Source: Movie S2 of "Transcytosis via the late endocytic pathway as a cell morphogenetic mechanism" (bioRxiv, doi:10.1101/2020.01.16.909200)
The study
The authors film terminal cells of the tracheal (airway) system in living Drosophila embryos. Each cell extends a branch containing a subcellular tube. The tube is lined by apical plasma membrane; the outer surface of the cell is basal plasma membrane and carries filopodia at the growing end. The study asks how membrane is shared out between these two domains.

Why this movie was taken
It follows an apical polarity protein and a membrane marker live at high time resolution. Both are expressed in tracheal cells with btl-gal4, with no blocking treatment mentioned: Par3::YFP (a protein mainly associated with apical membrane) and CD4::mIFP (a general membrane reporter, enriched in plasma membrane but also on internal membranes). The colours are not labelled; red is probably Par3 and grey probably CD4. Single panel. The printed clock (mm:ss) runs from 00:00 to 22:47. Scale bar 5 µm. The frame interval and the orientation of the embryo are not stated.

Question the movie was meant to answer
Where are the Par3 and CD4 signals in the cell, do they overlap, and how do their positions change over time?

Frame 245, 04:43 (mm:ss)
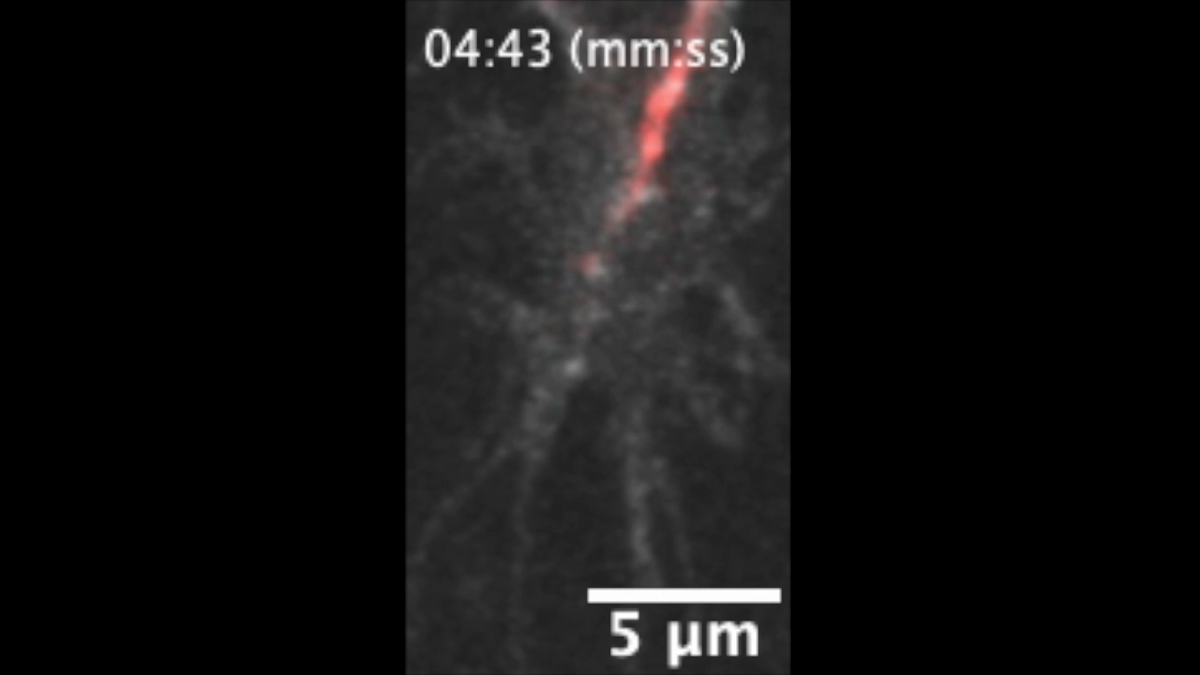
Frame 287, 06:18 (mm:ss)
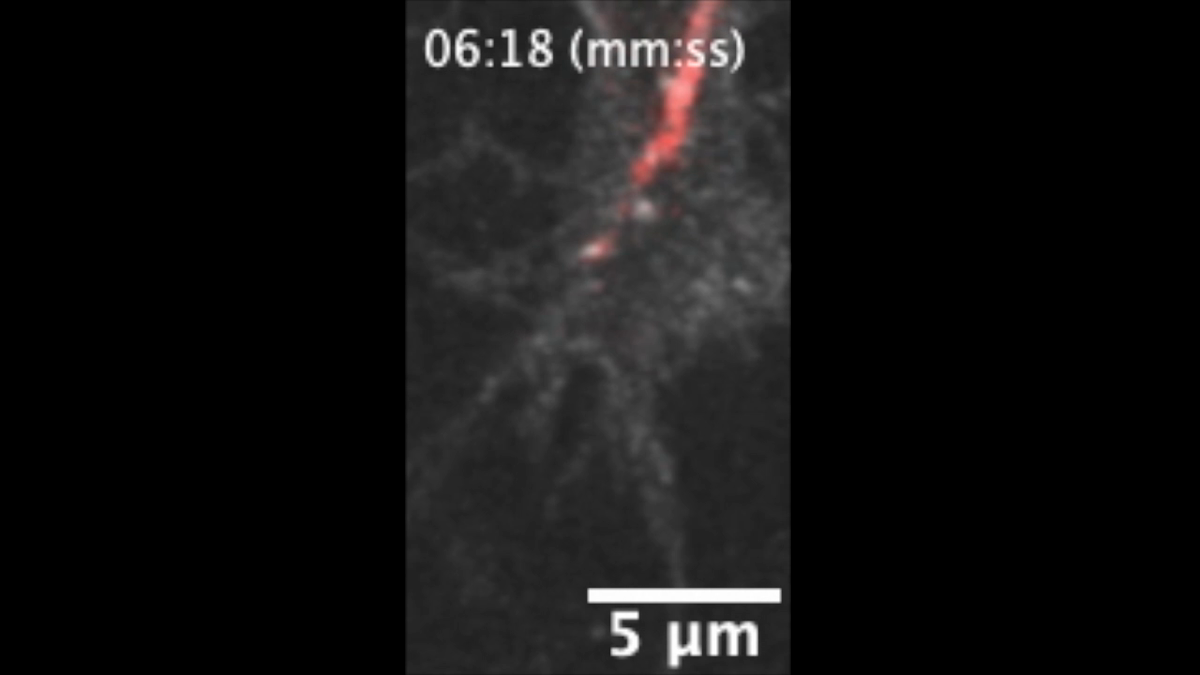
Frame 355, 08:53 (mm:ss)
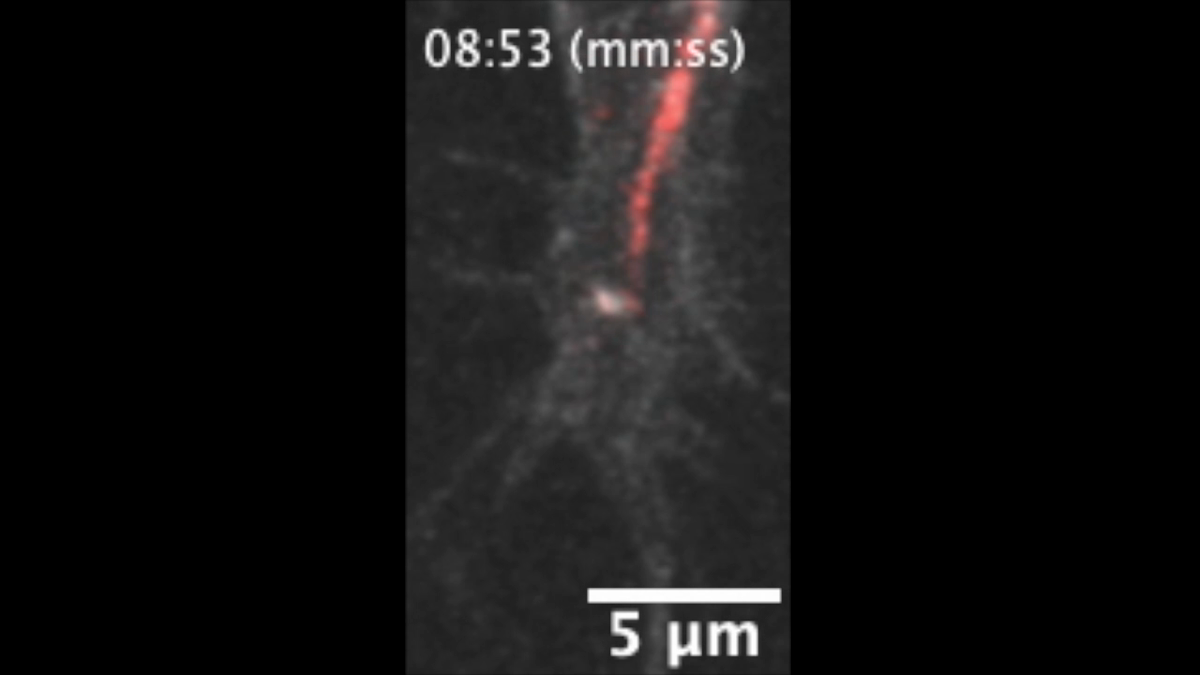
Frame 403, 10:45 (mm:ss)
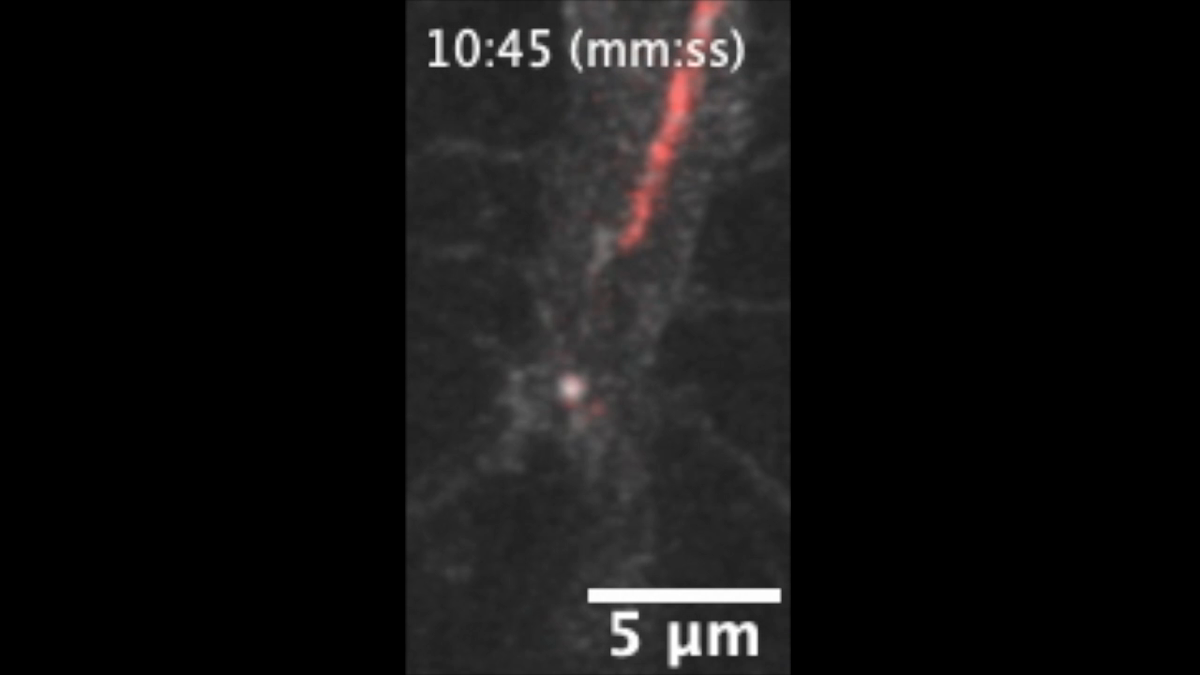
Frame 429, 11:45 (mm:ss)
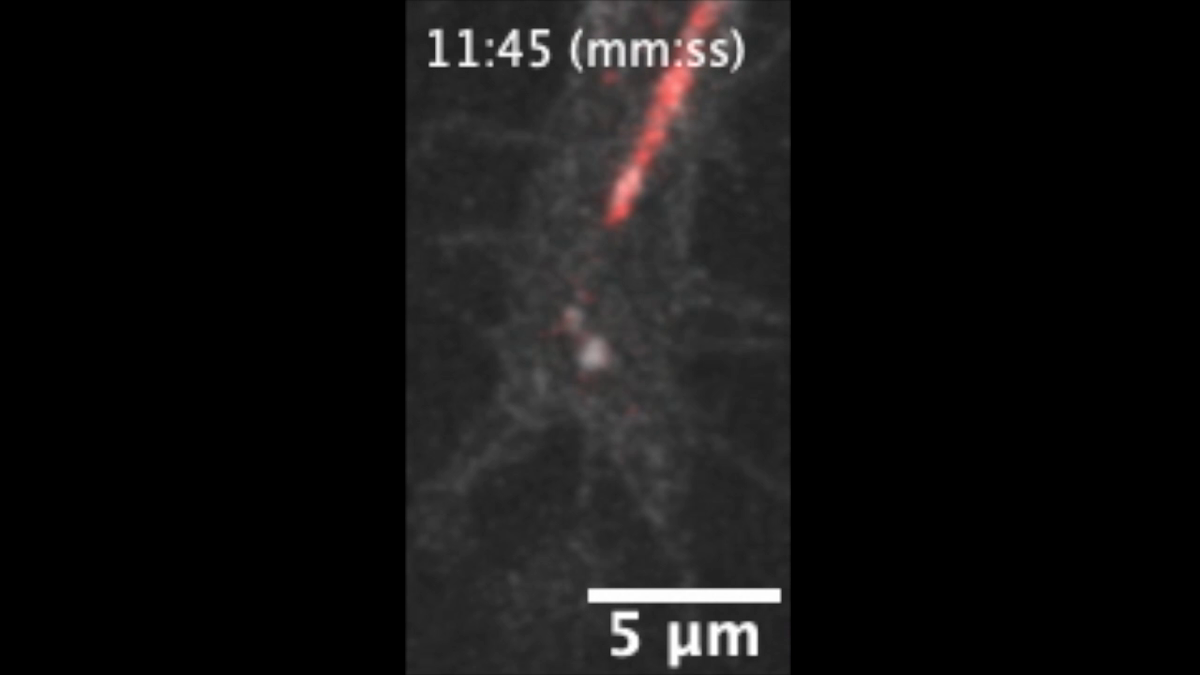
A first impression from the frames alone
A Par3- and CD4-positive organelle assembles just ahead of the growing tube, then leaves it for the basal front. Seen: mixed CD4/Par3 pieces lie at the tube tip by 06:18-06:27, form a C-shaped or ring-like object about 0.8 µm across at 07:10, and appear as several pieces at 07:44 and two at 08:18. They become one compact body by 08:53, which lies by the tip at 09:01 and reaches the base of the fork by 10:45. It moves relative to the tube, so drift cannot explain it. Known: Par3 is mainly associated with apical membrane, and endosomes can fuse, tubulate and run on cytoskeletal tracks. Inference: an endosome or multivesicular body may collect apical membrane at the tube front and act as a sorting station between the apical and basal domains. This is the movie's best candidate for a membrane-sharing route. An apical origin and basal delivery are not shown, and Par3 could be recruited directly from cytosol.

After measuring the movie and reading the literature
Endosome gathers at tube tip, visits cell front
In one growing fly airway cell, small membrane pieces at the tip of the inner tube give way to one compact body that goes once to the cell's front, stays for about a minute and comes back; the source paper already shows such bodies and explains them as late endosomes that sort membrane between tube and surface.

A terminal tracheal cell must enlarge two membranes together: the apical lining of its inner tube and its basal outer surface. The first reader noticed a Par3- and CD4-positive organelle forming ahead of the tube and leaving it for the basal front, and proposed an endosomal sorting station. Photoconversion and Rab markers, the tests that would settle this for the body itself, cannot be run on the movie.

What is seen is one body in one cell. Small two-colour pieces hover at the tube end, join and separate over 8.6 s images, and give way to one compact spot by frame 343. Its Par3 signal exceeds the 99th percentile of nearby cytoplasm in 51 of 51 tracked images. It stays near the tube tip, drifts ahead, then jumps 1.7 µm in one interval to the fork while estimated image drift is nil.

Some details need correcting. Pieces were at the tip before the stated window. The C shape lasts one or two images and may be two touching vesicles. And the body does not end at the front: after about a minute it goes back toward the tube. That return is less certain than the departure, because Par3 dips at frame 429 and part of the movement is drift. CD4 is 0.87 of its earlier level at the fork and 0.92 afterwards, against 0.94 for the whole cell; Par3 is 1.08, but tube Par3 rose more. Large unloading is excluded, a loss of about 10% is not.

The CD4 sequence repeats in one of three other movies opened, Movie S7, by eye. In Movie S6 the single dynamin-blocked cell shows no such body, but it hardly grew.

The source paper already reports the finding. It cites this movie for Par3 appearing to originate from the tube and move to the tip, and Fig. S1E prints images from about frames 275-291. Fig. 1I shows pieces becoming a compact body in another cell. Markers in other cells carry the explanation: apical cargo and Crumbs in these vesicles, Rab5 giving way to Rab7, multivesicular bodies near the tip, and loss of the vesicles when dynamin is blocked. The authors call the multivesicular body a hub and draw both basal delivery and recycling to the tube.

A late-endosomal collection point is therefore the likely reading, supported by the paper rather than by this movie. Apical origin and basal transfer for this body are inferred, and Par3 recruited from cytosol is not excluded. Only the single round trip is not described individually, and backward vesicle movement is already plotted in Fig. 6C. Interest beyond the publication is low.

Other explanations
1. Curled end or thin extension of the tube (about 0.07): for, Par3 bridges tube and pieces in several images (e.g. 329-331), the body lies beside the tube at 365-385, and the view is a projection. Against, a 3-4 µm gap without a continuous Par3 line at 403-425, and PH, which marks the tube, does not mark these structures.
2. Par3 over-expression aggregate (about 0.05): the paper cites an earlier suspicion; endogenous Crb::GFP in CD4 vesicles argues against it. Separately, Par3 recruited from cytosol to an endosome is compatible with the late-endosome reading and is not excluded.
3. Drift or focus: rejected for the departure (drift 0 px); about a third of the return may be motion of the whole cell.
4. Two bodies exchanged between images (about 0.15 for the return; does not alter the endosome reading): the Par3 dip at 429 and the 8.6 s gaps allow it; one candidate above threshold per image at 399-433 and visible continuity speak against.
5. New Golgi-to-membrane carrier (about 0.05): Crb::GFP already fluoresces there and GFP matures slowly.

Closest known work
PMC7429744 (opened): published EMBO J version of the source; nearest paper. Same vesicles, same movie (EV2), same claim that Par3 leaves the tube for the tip; adds Rab11 (no overlap with CD4 vesicles travelling to the tip) and shrb mutants. Left as new: only the single pause-and-return of one body, not described individually in the passages read. Gervais & Casanova 2010 (not found in the open collection; known only as cited): earlier report of Par3 ahead of the tube, moving to the tip, suspected as an over-expression artefact. PMC7056964 (opened, passages): Rab knockdowns in tracheal terminal cells, mainly larval; no such organelle behaviour in the passages read. PMC7661041 (abstract only): cytoskeletal crosstalk for the same lumen; not about endosomes.

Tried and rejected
Ring organelle: not supported, 1-2 images with lobes about one spot width apart. Drift as cause of departure: rejected. Bulk unloading: not detected, but a loss of about 10% is within or just beyond the scatter. First tube-tip finder merged tube and pieces; a ridge-following tip replaced it, which still fails at 369 and 385. Track beyond frame 531 not used. Automatic tracking in S7 jumped between spots (steps of 100-246 px), so S7 was judged by eye.

